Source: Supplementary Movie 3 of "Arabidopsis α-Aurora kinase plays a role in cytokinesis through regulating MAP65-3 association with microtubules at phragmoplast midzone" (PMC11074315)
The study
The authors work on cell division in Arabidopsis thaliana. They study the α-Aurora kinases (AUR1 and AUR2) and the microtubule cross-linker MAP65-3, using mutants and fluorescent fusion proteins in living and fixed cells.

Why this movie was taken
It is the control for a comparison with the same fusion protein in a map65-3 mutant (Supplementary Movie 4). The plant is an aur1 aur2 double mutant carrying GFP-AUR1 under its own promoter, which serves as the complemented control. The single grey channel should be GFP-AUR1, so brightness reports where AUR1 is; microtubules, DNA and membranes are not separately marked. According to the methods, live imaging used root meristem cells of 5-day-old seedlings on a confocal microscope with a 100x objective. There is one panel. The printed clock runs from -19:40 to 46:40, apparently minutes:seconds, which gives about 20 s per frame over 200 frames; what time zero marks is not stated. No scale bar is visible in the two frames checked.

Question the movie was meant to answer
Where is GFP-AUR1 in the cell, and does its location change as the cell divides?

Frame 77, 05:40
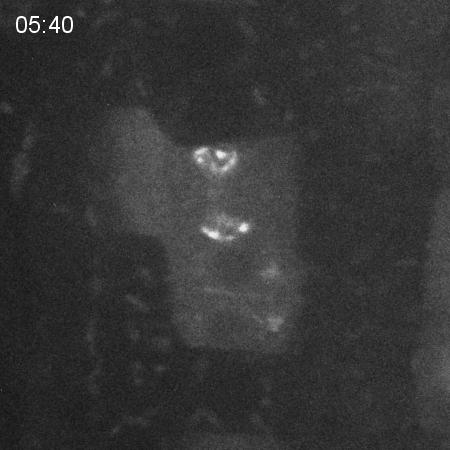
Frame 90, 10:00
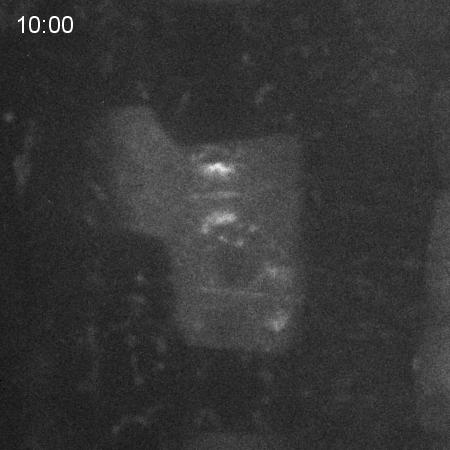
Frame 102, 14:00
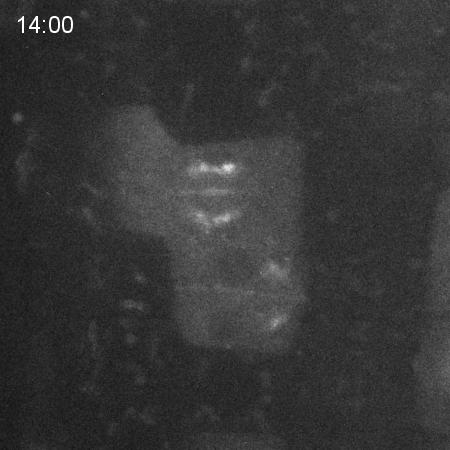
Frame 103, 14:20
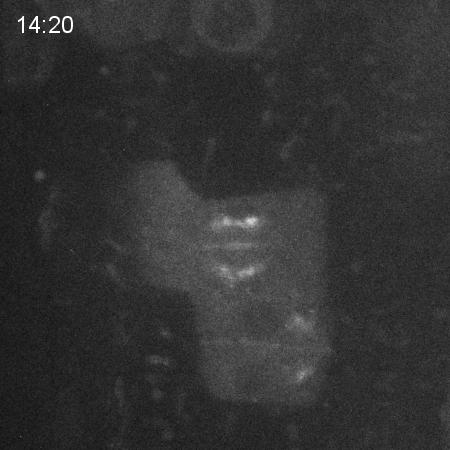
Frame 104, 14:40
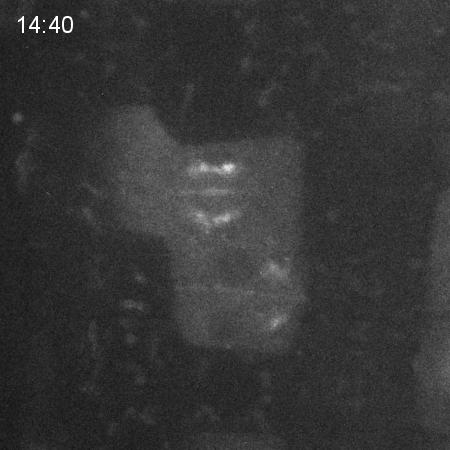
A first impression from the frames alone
The facing-side AUR1 pool lines up with the phragmoplast, not with the centre of the lower daughter nucleus. Seen: around 08:40 to 10:20 the lower daughter still has a residual AUR1 rim that shows roughly where its nucleus is. The new bright crescent is off centre on that rim, toward the near side. It sits under the midzone line and opposite the band of the upper daughter, while the remaining rim spots extend further to the far side. Known: in fixed root cells AUR1 and TPXL3 lie beside the facing surfaces of the daughter nuclei, at or beyond the phragmoplast ends [PMC12012799]. Inference: if the re-forming envelope alone recruited AUR1, the crescent should be centred on the facing side of the nucleus. The offset suggests that something organised by the phragmoplast, perhaps its distal ends, selects the site. This bears on the envelope-or-phragmoplast ambiguity left open in the notes.

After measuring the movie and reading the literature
Aurora bar between nuclei is only slightly off-centre
After chromosomes separate in a plant cell, Aurora kinase gathers in a bar on the inner side of each new nucleus; in this cell the lower bar is only slightly off-centre, roughly as the tilted division predicts, and the paper already places this Aurora at the far ends of the microtubules that build the new wall.

What cannot be tested comes first: the movie marks neither envelope nor microtubules and nothing was perturbed, so it cannot show what recruits AUR1.

In telophase GFP-AUR1 occupies two places on each daughter: a fading rim inherited from the spindle pole, and a new bar facing the sister nucleus. Both are plain from about frame 80, with negligible drift. The same bars appear in the map65-3 movie, so 2 of 2 cells. The first reader saw that the lower bar is off-centre on its rim and inferred that the phragmoplast places it.

The offset is small and fragile. Over 11 frames the lower bar lies 2.9 px left of the rim centre on a rim about 58 px wide, but 5.5 px right of the midzone centre. It is thus nearer the nuclear centre than the midzone centre, against the title. At strict rim thresholds the offset shrinks or reverses, and without one bright spot it vanishes in frames 80-83. In frames 86-89 a fit to the far rim makes it larger, 5-8 px, in the first reader's favour, though the rim is then breaking up. Only after the rim fades does the bar drift to the midzone's position.

The upper bar suggests a simpler account. It is off its own nucleus by 5 px the other way. Anaphase was tilted, the daughters are staggered, and each bar lies toward its sister. A line between rim centres predicts the lower bar within 1 px and the upper within about 3 px. In map65-3 the residuals are 0.7 and 1.9 px, but the lower one grows to about 6 px at stricter thresholds and the upper offset is weak. An envelope patch facing the sister predicts the same, so this does not discriminate.

The phragmoplast reading gains more from later frames. In 2 of 2 cells the bars become spots that lie outside the visible dark nuclei, on both sides in map65-3 and on the right in the control. That is seen; that microtubule ends hold AUR1 is inferred. My attempt to correlate bar and midzone edges failed.

The source paper already places telophase AUR1 at the distal ends of emerging phragmoplast microtubules, with tubulin stained, and prints this cell at 06:20 and 10:00. PMC12012799 describes the same polar and facing pools and enrichment at or beyond the distal ends. What is left is an unmeasured offset of a few pixels that tilted geometry largely explains.

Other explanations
1) Re-forming envelope, on the side facing the sister nucleus, recruits AUR1 in the early stage: about 20%. For: it makes the same prediction (bar on the joining line, residual -0.8 px in S3 lower), so the first reader's centring argument does not discriminate; the early crescent is nearer the nuclear centre than the midzone. Against: the late spots lie outside the nuclear outline in 2 of 2 cells. Two successive mechanisms remain possible. PMC12012799 describes TPXL3 returning to the envelope as a later, separate step.
2) Rim outline or single-section sampling creates part of the apparent offset: likely contributes (about 40%, not exclusive of the others). The offset changes sign at the strictest threshold and disappears in frames 80-83 without one spot.
3) Drift, spliced frames, display: excluded for frames 79-102 (drift under 0.5 px; displaced frames 103 and 105 lie outside).
4) Saturation: clipping is confined to anaphase and the early rim; crescent peaks are about 90-140 above a background near 77, so centroids are not clipped.

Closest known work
PMC11074315 (opened, source): same pool, same proposed site; no offset measured. PMC12012799 (opened, searched passages; figures not viewed): nearest other paper. Live TPXL3-GFP and fixed FLAG-AUR1: remnant signal at poles and new signal opposite the poles in telophase, then enrichment at or beyond the phragmoplast distal ends facing daughter nuclei, later return to the envelope. Same two pools and same ambiguity; differs in not considering tilted divisions. PMC13606213 (opened, searched passages): only an interaction passage was returned, nothing on this. PMC12012694 and PMC7139753: seen in search results only. Left as new: only an unmeasured offset of about 3 px.

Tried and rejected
Edge tracking of midzone line against flanking bars: S4 r 0.66-0.78, but both trend with time and the line fades below threshold; S3 r -0.29 to 0.40 with missing edges. Not used as evidence of coupling. S4 correlation of widths in a first version: 0.23 and 0.03, dominated by failed fits. S4 midzone centre in frames 21-32: SD 14-15 px, unusable. First rim extents picked up background and were replaced, then checked at five thresholds. Upper rim in frames 90-91 fails, so means use frames 79-89.

